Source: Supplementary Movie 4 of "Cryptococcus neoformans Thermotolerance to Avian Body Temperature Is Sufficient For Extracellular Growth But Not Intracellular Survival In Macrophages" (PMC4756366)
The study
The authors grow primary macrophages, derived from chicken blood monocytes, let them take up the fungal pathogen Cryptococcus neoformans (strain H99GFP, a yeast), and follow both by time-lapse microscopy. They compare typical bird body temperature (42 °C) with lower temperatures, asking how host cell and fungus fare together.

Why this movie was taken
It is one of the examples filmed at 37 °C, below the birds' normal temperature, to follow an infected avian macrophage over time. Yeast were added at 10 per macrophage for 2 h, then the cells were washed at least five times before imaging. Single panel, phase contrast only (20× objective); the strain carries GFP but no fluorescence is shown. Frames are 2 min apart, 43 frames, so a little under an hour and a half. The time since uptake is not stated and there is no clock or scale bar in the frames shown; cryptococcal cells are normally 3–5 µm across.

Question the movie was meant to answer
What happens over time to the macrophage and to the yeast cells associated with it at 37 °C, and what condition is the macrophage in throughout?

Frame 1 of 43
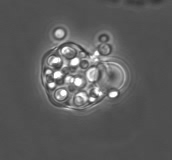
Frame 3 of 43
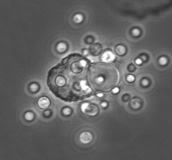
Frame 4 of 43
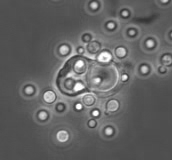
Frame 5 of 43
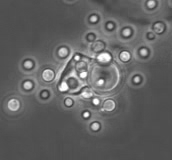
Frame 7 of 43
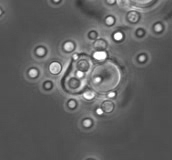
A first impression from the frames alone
Most of the fungal cargo leaves in one interval of at most 2 minutes, and the remnant then reseals and pulls into angles. Seen: in frame 2 the cell is full of yeast-sized bodies. By frame 3 most are gone, about twenty new yeast-like cells lie around it, and the remnant is dark with a ragged edge. The edge is smooth in frame 4 and angular in frame 5. Known: non-lytic expulsion of Cryptococcus occurs in other macrophages, including mass release. Inference: so many yeasts leaving together, with no lysis in the following 80 min, implies a shared exit or closely coupled fusion events, plus very fast disposal of the emptied membrane. Rupture followed by resealing would look the same at this frame rate.

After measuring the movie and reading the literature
Bird macrophage dumps most yeasts between two frames
In one filmed bird macrophage, most of the fungal cells packed inside left between two consecutive frames and the host lost about half its visible area; the authors filmed, named and plotted this same event, and whether the host membrane tore and resealed was not tested.

The tests that would decide the mechanism, a dye for membrane integrity and markers for the exit route, do not exist for this phase-contrast movie. What follows is one event in one cell.

That event is real. A chicken macrophage crowded with Cryptococcus loses most of its visible cargo between frames 2 and 3: spots clear of the host go from 3 to 24, spots inside from 19 to 10, and by hand the bodies inside fall from about 17 to 5. The outlined host shrinks from 3098 to 1465 px, then to 1010 and 902 px.

Several measurements cut against the first reader's wording. More bodies appear outside (about 21) than are visibly lost inside (about 12), and in Movie S3 groups of loose yeasts pass an unchanged host from frame to frame, so 'about twenty' is an upper bound. 'At most 2 minutes' follows the legend and Methods, but Figure 4d stamps frames 1-4 three minutes apart; about 3 min is the safe limit. The frame 3 rim looks dark and mottled, yet its roughness is sub-pixel in frames 3-5 and no gap is resolved, so 'reseals' is not shown. The angles in frame 5 are real, and both corners sit beside bright retained bodies. I infer a deflated cell drawn tight over its remaining contents.

Survival is likely but not proven. Dark patches beside the remnant in frames 35-41 shift around its sphere, more than an hour after release. They are intermittent, and in frames 9-20 a neighbour could contribute.

The paper already reports this. Figure 4d shows frames 1-4, names 'large vacuole vomocytosis' and uses the ruffling to argue viability; the text contrasts 'massive vacuole exit' with single expulsions, and the supplement calls it a 'massive vomocytic event'. Figure 3d appears to show the same cell filling over the preceding hours within one outline, which argues against yeasts merely lying on top, and the text describes large phagosomes with many yeasts in 70% of macrophages at 37 C. The reader's shared exit is thus the authors' own reading. In mammalian macrophages, simultaneous emptying through membrane fusion was supported with dextran (PMC2920849), and extrusion of many yeasts was reported in murine cells (PMC1988836).

None of the 4 other movies opened shows a second mass release; S5 is hourly and a weak test. What is left as new is a measurement of shrinkage, an explanation of the corners, and a time-stamp conflict. Interest is low.

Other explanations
(1) Plasma-membrane rupture then resealing, about 10%. For: abrupt collapse, mottled rim, partial retention. Against: later moving ruffles; no gap resolved. Untested: no dye.
(2) Lysis with a dead remnant and ruffles from another cell, about 7%. For: the remnant fades, stays small, ruffles are intermittent, a neighbour is near up to about frame 23. Against: in frames 35-41 the ruffle hugs this cell's sphere with no neighbour body beside it.
(3) Yeasts lay on top, or all newcomers were strangers, about 2% as the full explanation; strangers are likely a contributor (also a loose group at 24 h in Fig. 3d). Against: host area and internal bodies halve together, and Fig. 3d shows gradual filling within the outline.
(4) Splice, crop or focus artefact, about 1%. Background 81, 81, 86, 87 in frames 1-4; the large sphere and attached yeasts carry across; Fig. 4d shows the same sequence.

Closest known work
Nearest: PMC4756366 (source, opened in passages): same event, same movie. Left as new: only the measurements of area loss and outline, and the time-stamp conflict.
PMC2920849 (opened, passages): mammalian macrophages; sudden dextran loss together with expelled cryptococci, fusion of phagosome and plasma membrane. Same: emptying of several yeasts at once (Fig. S6C legend). Differs: has markers; no angular remnant in passages read.
PMC1988836 (opened, passages): extrusion of many cryptococci from murine macrophages, followed by growth of a vacuole up to about 15 um. Differs: here the large sphere precedes release.
PMC6935858 (opened, passages): review; induced phagosomal permeabilisation shifts exit to lysis.
PMC6802926 (abstract only): membrane holes usually sealed within 10-45 s, so rival 1 is feasible.

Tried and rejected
Polar edge tracing failed in frames 1, 2, 5 and 6; hand-guided outlines replaced it and still mis-snapped in parts of 1, 2 and 6. A normalised template counter put hits on blank background and gave no usable step (16, 23, 29, 25); not used. A gradient-area proxy failed its positive control: main-movie area rose from 6134 to 9066 at frame 3 because loose yeasts merged with the host; its S3 drops at frames 173, 247, 289 and 448 were passing yeasts. Automatic sphere centres wander by several pixels, so ruffle angles are approximate. My earlier statement that retained yeasts exclude one shared compartment was too strong and is withdrawn.

